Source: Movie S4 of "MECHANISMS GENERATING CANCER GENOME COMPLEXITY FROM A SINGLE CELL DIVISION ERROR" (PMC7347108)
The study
The authors induce chromosome bridges, strands of DNA that still connect two daughter cells after division, in cultured human cells. They follow the bridges by live imaging through the following interphase and ask what happens to them and to the genome.

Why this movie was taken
To follow a bridge and the actin cytoskeleton together in living RPE-1 cells (telomerase-immortalized human cells). GFP-BAF (barrier-to-autointegration factor) is the reporter used to see the bridge; RFP-Utr261 reports actin. Three panels show the same field: left, merge (GFP-BAF green, RFP-Utr261 red; labelled All); middle, GFP-BAF alone in grey (labelled GFP); right, RFP-Utr261 alone in grey (labelled TxRed). Widefield imaging, 20x objective. The printed clock runs from 0 to 70 min, over 15 frames, about 5 min apart. Red and cyan arrowheads were added by the authors to point out places of interest. No scale bar is given, and the bridge-induction method for this movie is not stated in the material available.

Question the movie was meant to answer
How do the chromosome bridge and the actin signal behave over time, and is there any relation between them in place or timing?

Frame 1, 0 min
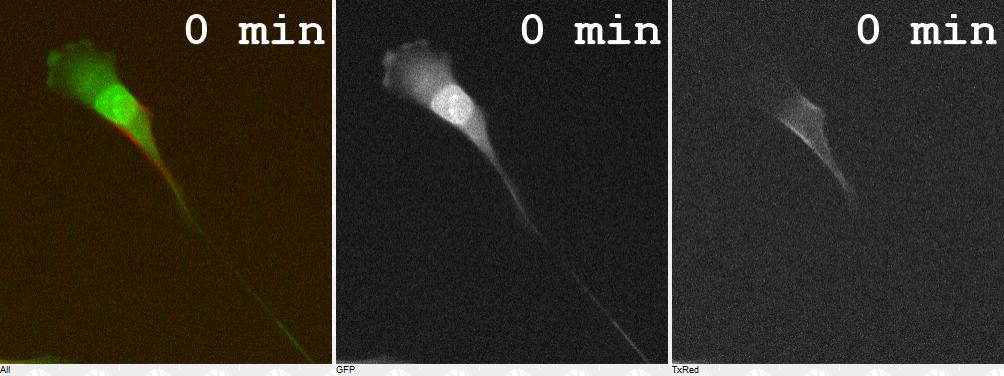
The system is one daughter of an RPE-1 cell that divided without fully separating its chromosomes, so a strand of DNA still seems to tie its nucleus to a sister outside the field. BAF is a small protein that binds double-stranded DNA and helps link chromatin to the nuclear envelope, so GFP-BAF marks both nucleus and bridge, while its soluble pool also fills the cytoplasm. Utr261, the actin-binding part of utrophin, reports filamentous actin. Migrating cells normally push out an actin-driven front and retract the rear by actomyosin contraction. A tethered cell would pull on its own chromatin, and the movie tests whether actin changes coincide with changes in the bridge.

At present the bridge appears unbroken. The cell is in interphase, with an intact, BAF-rich nucleus, and is polarized: a broad, ruffled lamella spreads away from the bridge, and the rear tapers into a long, nearly straight strand, which suggests tension. Actin filaments are concentrated along the edges of the cell body behind the nucleus and into the tail, but none is detectable on the thin distal strand. That strand is probably DNA within a fine cytoplasmic tube; soluble GFP-BAF could contribute to its signal.

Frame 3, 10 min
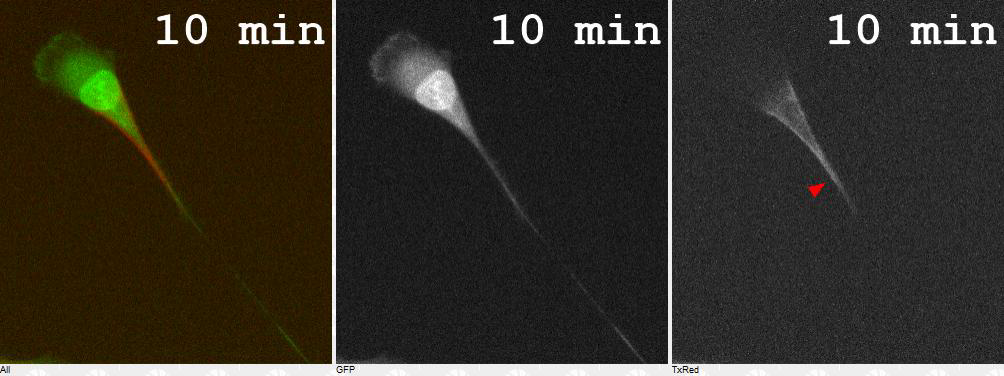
The cell is crawling away from its tether, but its rear is not following, so the trailing process is being drawn out. Over 10 min the lamella advances and the nucleus moves forward by roughly half its own diameter, while the far end of the actin-rich tail stays almost where it was. The bulge beside the nucleus flattens, and the cell body becomes a straighter-sided cone.

Within that cone, the actin at the two edges converges into a more continuous bundle in the tail, which the authors mark from 5 min. Existing filaments could simply be aligned and packed together as the tail narrows, or new filaments could be assembling under load. Either arrangement would suit myosin-driven contraction, but myosin is not labelled.

The GFP-BAF strand remains straight and traceable beyond the actin, with no clear gap or recoil, so the bridge probably still holds. Actin is strengthening at the base of the bridge before any visible break.

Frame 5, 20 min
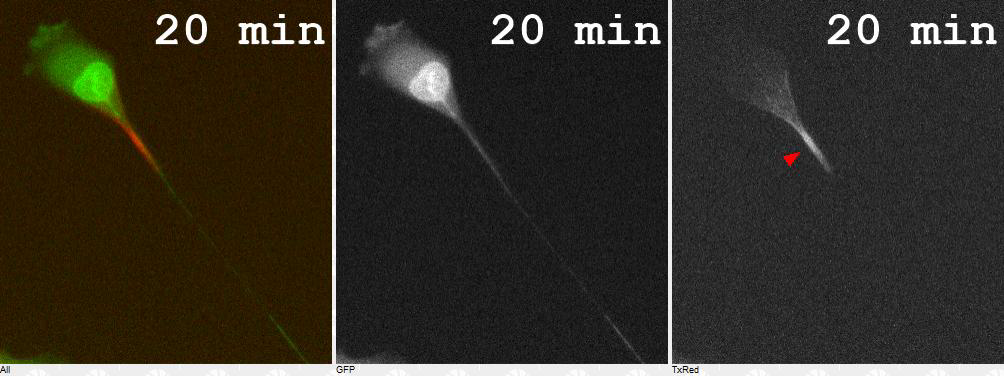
The cell's rear has begun to retract, while the bridge stays stretched out behind it. The far end of the actin tail moves toward the nucleus by about a nuclear diameter, mostly in the first 5 min, whereas the nucleus advances only slightly. The actin-rich region therefore shortens and brightens into a compact bundle at the neck of the cell, as the cone behind the nucleus narrows.

This shortening suits actomyosin contraction, and the dimming of actin along the cell-body edges favours gathering of existing filaments, though new assembly could contribute.

The GFP-BAF strand does not shorten with the actin. It stays straight and traceable beyond it, without clear recoil, so more of the bridge now lies outside the actin bundle and probably remains under tension. A GFP-BAF streak runs from the nucleus into the neck, possibly the bridge base, which would let contraction there load the chromatin. At the front, the lamella becomes lobed and ragged, perhaps because forward progress is being resisted.

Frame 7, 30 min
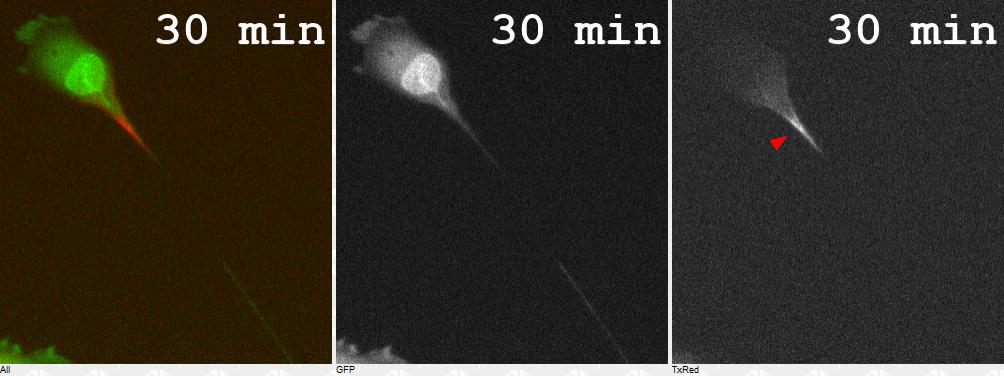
The bridge breaks between 25 and 30 min, with the actin bundle still in place at its base. At 25 min the actin tail has contracted further: its end draws in by a third of a nuclear diameter and its peak brightens, while the nucleus advances by less than a tenth of its own diameter. The GFP-BAF strand beyond it is still traceable and about as bright as before, but slightly bent. By 30 min a gap of about two and a half nuclear diameters, with no signal left above background, separates a short stump behind the cell from a distal strand with a distinct end.

Both ends have probably recoiled. GFP-BAF within the outer half of the actin bundle falls by more than half although the actin there hardly changes, and the distal strand becomes brighter near its new end. The gap therefore does not mark the point of breakage: failure of the thinly stretched middle segment seems likelier, but failure at the bundle is not excluded. The distal strand also shifts sideways while staying nearly straight, so it is not firmly stuck to the substrate.

The nucleus, which had been slowing, moves forward by a quarter of its diameter in the 5 min in which the gap appears, as expected if the bridge had been holding it back. The actin bundle travels with it and does not disperse. A GFP-BAF streak persists between nucleus and neck, so the cell probably keeps a bridge stub. Actin accumulation thus precedes rupture, a correlation that does not prove cause.

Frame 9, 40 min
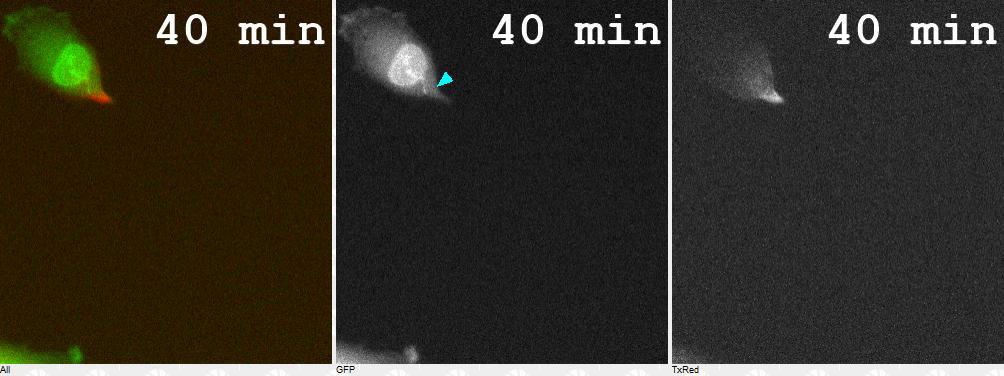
Both sides of the broken bridge are now retracting. By 35 min the end of the distal GFP-BAF strand has run back about two nuclear diameters toward the presumed sister, swinging sideways as it goes, and by 40 min it has left the field. Such fast withdrawal fits residual tension in the strand, or pulling by the sister.

On this side, the end of the tail moves forward by roughly half a nuclear diameter by 35 min, then by a further four-fifths as the tail collapses to a short point. The nucleus advances by little more than a third of its diameter in the same 10 min, so most of the movement is the rear catching up. With its tether gone, the rear probably completes its delayed retraction by actomyosin contraction and membrane recoil. Actin packs into a bright wedge at the rear while the total Utr261 signal in the cell does not rise, which suits gathering of existing filaments, although local assembly from the soluble pool is not excluded.

The GFP-BAF streak beside the nucleus, marked by the authors, becomes shorter and more bent, consistent with a slack bridge stub being drawn in. Its visible end now lies close to the nucleus, and the brightest actin lies farther back, toward the tail tip. Actin thus persists behind the stub after rupture, held there perhaps by the retracting rear itself.

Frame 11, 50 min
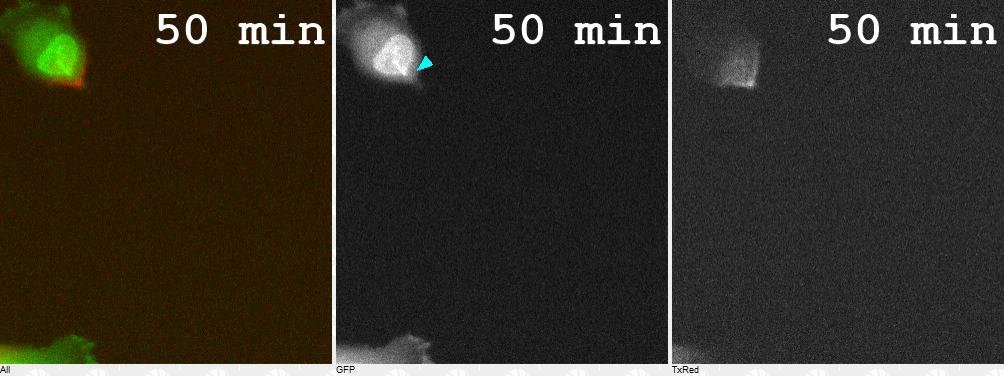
The cell continues to retract its rear and gathers its bridge stub against the nucleus. The tail tip moves forward by about three-quarters of a nuclear diameter, mostly after 45 min, while the nucleus advances less than half that diameter, so the rear now catches up with the nucleus instead of being drawn out behind it.

Actin loses its compact wedge and spreads into a fainter band along a blunt rear margin and the adjoining side. Total Utr261 signal in the cell stays the same, so the reporter is redistributed rather than bleached or lost. Without a tapering neck to gather them, the filaments are probably relaxing into ordinary rear cortex, though some may be disassembling and releasing the reporter into the cytoplasm. The strong bundle thus fades only after the tether is lost, which fits a structure maintained by load, but does not prove it.

The GFP-BAF stub shortens to small spots just outside the nucleus by 45 min, then appears as a bright spot at its rear corner, in line with a streak inside the nuclear outline that was already there before the break. The stub has probably been reeled in or folded there; widefield cannot show whether it lies inside the nucleus or over it.

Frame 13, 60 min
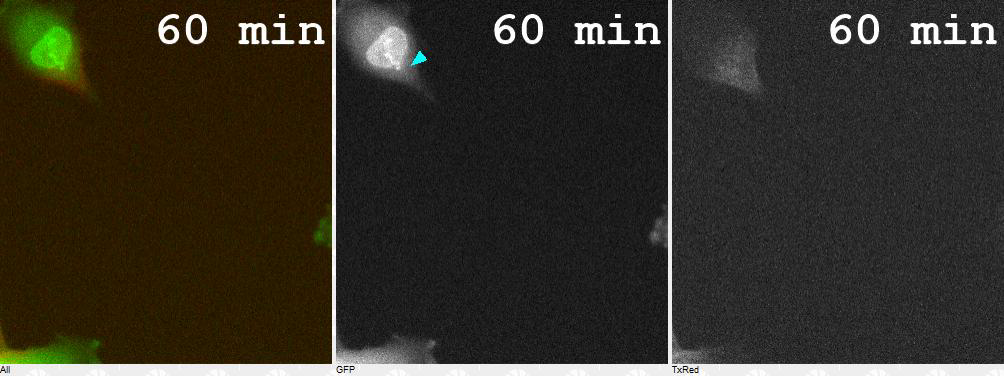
The cell stops retracting its rear and spreads it out again. Mostly by 55 min, the rear margin reaches backward by roughly a third to half a nuclear diameter as a tapered, faint tail, while the nucleus edges forward. Because the tip itself moves outward, forward drag alone cannot explain it; the cell is probably re-spreading after recoil.

Actin does not rebuild its bundle in this tail. It fades from a bright rear band at 50 min to faint, diffuse signal by 60 min, yet the total Utr261 signal in the cell is unchanged. Bleaching is therefore not the reason: filaments have spread out as the cell flattens, or have disassembled and released the reporter. A tapered rear is not enough to gather actin, which weakens my geometric explanation and favours dependence on load, though myosin remains unseen.

The GFP-BAF stub is now reduced to a small bright spot at the rear margin of the nucleus, so the DNA has probably been retained there rather than lost. The bent streak running from this spot to mid-nucleus is not newly withdrawn bridge, since the same pattern was present inside the nuclear outline while the bridge was intact. It may be the chromatin from which the bridge emerges, or a fold of the nucleus.

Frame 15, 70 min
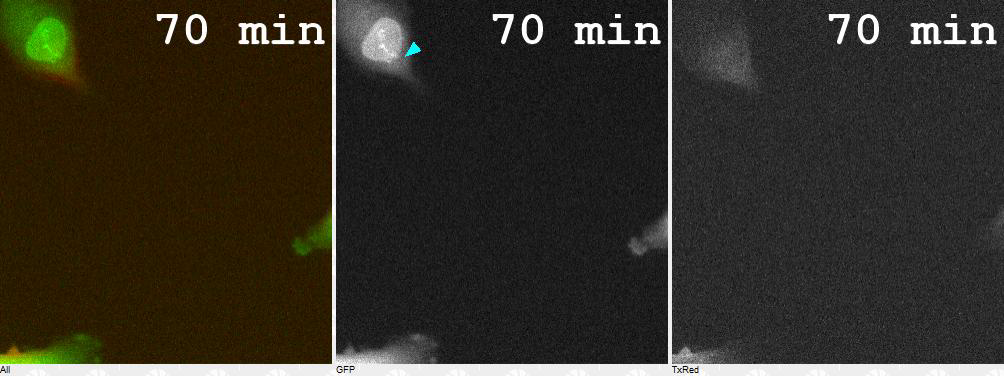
The cell has settled into ordinary, untethered migration, with its rear now keeping pace with its nucleus. Over 10 min, nucleus and tail tip both move forward by about a quarter of a nuclear diameter. The tail therefore neither extends further nor stretches, and the re-spreading of the previous interval has stopped.

Actin stays faint and diffuse, with only weak enrichment along the tapered rear. Bleaching does not explain this, because total Utr261 signal is only about 6% below its starting value and part of the cell has left the field. The absence of a rebuilt bundle again fits actin gathering that depends on load.

The bridge stub is now hard to tell from the nucleus: only small, weak GFP-BAF spots remain at the rear margin the authors mark. The brighter streak from mid-nucleus travels with the nucleus, but it was already there before the break. The broken DNA is thus probably still attached, folded over or into the nucleus, although its fate is less certain than its earlier withdrawal. Nearby, another cell extends a lobed protrusion inward; its identity as the sister is unproven.

Overall, actin gathered at the bridge base before rupture, outlasted it, and dispersed after rear retraction. This timing fits contraction pulling the bridge apart, but does not demonstrate it.

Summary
An RPE-1 daughter cell crawls by pushing out an actin-driven lamella and retracting its rear. Here a GFP-BAF-marked chromatin bridge, presumably running to a sister outside the field, tethers that rear. From 0 to 10 min the nucleus and lamella advance while the tail stays behind, and actin along the cell edges converges into a bundle in the tail. By 25 min this bundle has shortened and brightened at the neck, probably through actomyosin contraction, while the forward steps of the nucleus become smaller and the bridge stays stretched beyond it. The bridge is continuous but slightly bent at 25 min and interrupted at 30 min, when the nucleus moves ahead faster again. The distal strand withdraws at 35 min and has left the field by 40 min, when the tail has collapsed and actin forms a wedge at its tip. Actin spreads into a rear band by 50 min and is faint by 60 min, even though the rear re-spreads into a tapered tail; total actin-reporter signal hardly changes throughout, so these are redistributions, not bleaching. The bridge stub shortens to spots beside the nucleus by 45 min and to a spot at its rear margin at 50–60 min, barely distinct by 70 min as the cell migrates untethered.

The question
The movie answers this partly. In place, actin gathers at the bridge base, inside the tapering rear (10–25 min), and is not detected on the thin distal strand. The gap first seen at 30 min lies beyond the bundle, but both ends have probably recoiled, so the break point is not located. In timing, actin accumulates at least 10–15 min before the first visible gap, remains as a wedge at 40 min, and disperses between 45 and 60 min. The relation is therefore clear in this one cell, and it fits contraction at the base pulling the bridge until it fails. Cause is not shown here: myosin and force are unmeasured, nothing is perturbed, the exact break falls between frames, and ordinary rear retraction could also concentrate actin there. The paper's own Movie S5 supports a need for actin: in latrunculin A one long bridge stays unbroken for about 8 h, until the next mitosis, although the drug also stops the cells spreading and migrating. A later paper reports that inhibiting myosin light chain kinase delayed bridge breakage (PMC12528419).

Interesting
1. The thinly stretched middle of the bridge is the likeliest point of failure, but this is inference. By 30 min GFP-BAF falls inside the outer half of the actin bundle as well as in the gap, so the near end may have run back through the bundle. In Movie S3 another bridge fails in its thin, taut region. Faster imaging with a DNA label and a traction-force measurement would locate the break and the load.

2. Actin at the base may pull on the bridge, protect it, or both. In cytokinesis with bridges, actin patches at the canal base are reported to prevent breakage, and blebbistatin reduces both these patches and nuclear deformation (PMC12528419). Here actin gathers and contracts before the break, which fits pulling better, though this is a later stage. Local release of contraction in only one daughter would test it.

3. Actin does not re-bundle when the rear tapers again at 55–70 min. Bundling may need load from a tether. I hold this tentatively: bleaching is unlikely, but filament disassembly and simple spreading remain possible. Laser-cutting intact bridges should disperse the bundle if load maintains it.

4. A bright GFP-BAF streak inside the nuclear outline lines up with the bridge base before rupture and persists after it. It is therefore not evidence that the stub was pulled in; it may be chromatin feeding the bridge, or a nuclear fold. BAF also accumulates where the nuclear envelope ruptures (PMC9617480), so confocal imaging with DNA, lamin and cGAS markers would be needed to tell whether the remaining stub is enclosed.

